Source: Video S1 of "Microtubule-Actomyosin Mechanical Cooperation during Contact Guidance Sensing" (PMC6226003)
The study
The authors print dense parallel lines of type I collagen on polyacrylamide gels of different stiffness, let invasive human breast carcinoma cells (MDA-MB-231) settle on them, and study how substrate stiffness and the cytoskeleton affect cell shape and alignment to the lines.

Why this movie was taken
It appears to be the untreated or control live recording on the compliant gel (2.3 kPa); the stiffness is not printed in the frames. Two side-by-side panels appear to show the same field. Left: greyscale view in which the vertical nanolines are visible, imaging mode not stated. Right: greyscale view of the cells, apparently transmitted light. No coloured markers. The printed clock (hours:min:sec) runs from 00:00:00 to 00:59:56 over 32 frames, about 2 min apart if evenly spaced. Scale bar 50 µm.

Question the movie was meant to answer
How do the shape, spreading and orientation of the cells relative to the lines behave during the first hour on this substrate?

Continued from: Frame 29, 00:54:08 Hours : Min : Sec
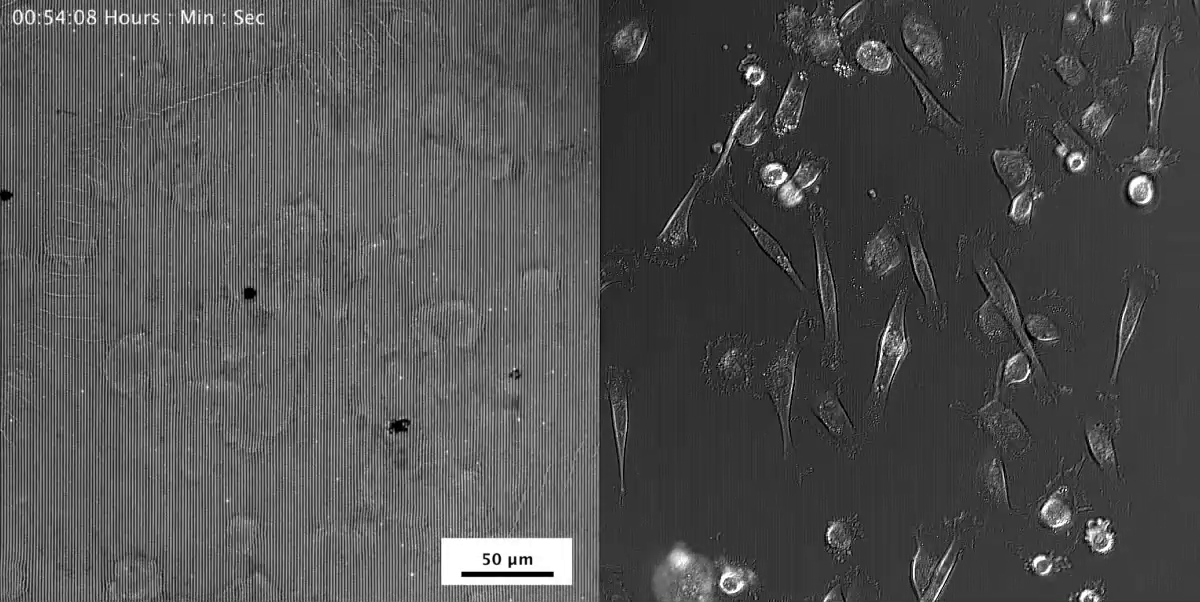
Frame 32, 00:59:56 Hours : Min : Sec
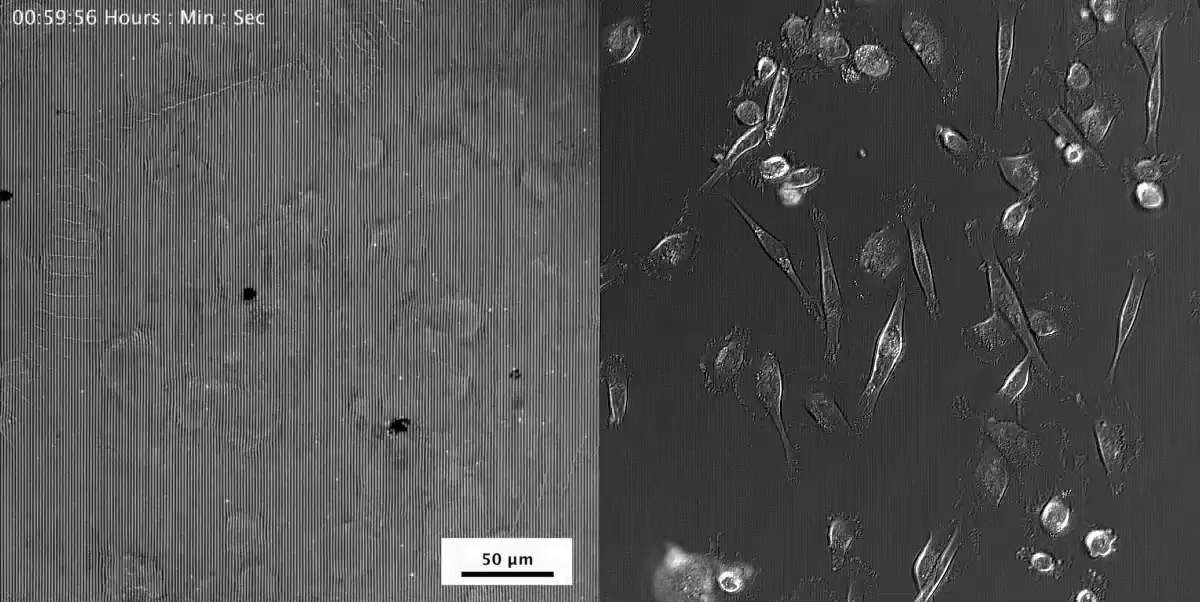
At the end of the hour, the cells are still turning over their attachments, and sudden tail release collapses both oblique and aligned cells. The long oblique cell near the top stays stretched through 00:56:04. By 00:58:00 its upper end has snapped roughly 30 µm toward the fringed opposite end, leaving a compact, raised body. The lines flanking that fringed end had been drawn in by just over 0.4 µm on each side; in the same step one side returns almost to rest and the other falls to about 0.2 µm. This recoil, at least 15 µm/min, therefore frees stored tension, probably actomyosin's, after rear adhesion failure, with the front still attached. The upper-left oblique cell also becomes compact by 00:56:04.

The left-edge spindle loses about 35 to 40 µm of aligned tail after 00:58:00, so alignment does not secure an adhesion. Another oblique spindle lengthens from about 63 to 85 µm and meets the long aligned one, which holds near 85 µm.

The central fringed cell remains unpolarised. Cells on this substrate can therefore spread, elongate and align within an hour, but unevenly and reversibly, and they pull visibly on the gel throughout; only the part of that pull directed across the lines can be seen.

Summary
These breast carcinoma cells attach to collagen, spread as thin sheets, pull on the gel, then polarise. Known mechanisms, not labelled here, would be integrin binding, actin-driven protrusion and actomyosin contraction. At 00:00:00 nearly all cells are round. From 00:01:56 to 00:03:52, individual cells spread almost equally in all directions, with edges advancing 2–3 µm/min, and the lines beside them are already drawn inward by 0.2–0.4 µm. By 00:07:44, pulling is widespread (up to about 0.6 µm) and some margins advance farther along the lines than across them; by 00:15:28 margins are elongated while most cell bodies lag. Between 00:23:12 and 00:38:40, broad cells develop concave flanks and become spindles, probably as contraction pulls margins between remaining adhesions. Some misaligned cells turn toward the lines; others stay tilted. From 00:40:36, end retraction repeatedly shortens cells, while others lengthen to about 85 µm, and several collapses coincide with recoil of the lines. At 00:59:56, roughly a dozen clear spindles coexist with round and fringed cells. Guidance therefore biases a continuing cycle of protrusion, contraction and release without fixing cell shape.

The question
The movie answers this partly. It clearly shows the sequence of shapes: round (00:00:00), broadly spread with the first axial bias (00:07:44), early spindles with mixed orientations (00:23:12), and many spindles lying near the line direction (00:46:24 and 00:59:56). Alignment is partial, uneven and reversible: the large spreader elongates while about 35° off the lines at 00:38:40, and the left-edge spindle loses its aligned tail after 00:58:00. A net population trend would need angles and aspect ratios for every cell, including overlapping ones. The substrate itself responds: the lines act as a built-in strain gauge, but only for displacement across them. In a companion movie of the same study, lines under spreading cells shift about five times less, which fits a softer gel here, although treatment could differ and neither stiffness is printed. The movie alone cannot show that stiffness or the cytoskeleton causes this behaviour, because it has no comparison substrate, drug or label.

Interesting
1. Cells grip across several lines before they elongate, then often let go sideways. Lines beside one early spreader relax between 00:07:44 and 00:17:24 as it narrows, and those at the large spreader's flank relax by 00:29:00 as it swings. Sideways release may be a step in polarisation rather than just failure; I am confident of the displacements, less so of their role. Paxillin imaging with traction force microscopy, with and without a myosin inhibitor such as blebbistatin, could test it. Aligned and oblique tails also recoil, at 10–15 µm/min or faster, so lines do not protect adhesions from stored tension.

2. Ragged fringes remain well outside many narrow bodies (00:23:12 and 00:46:24), and pale footprints can be wider than the bodies. Thin lamella may persist, or retraction may leave membrane on the collagen that later guides regrowth. I am confident of the fringes, but not of their identity. A membrane dye with TIRF or interference reflection imaging would distinguish these.

3. A tight cluster in the upper left stays mostly compact and bright while many separate cells spread; only late does one member become pointed. Cell contact may limit access to collagen or suppress spreading; poor viability or stacking could also explain it. Confidence is low, since some single cells also stay round. Tracking many singles and clusters with a viability dye would test this.

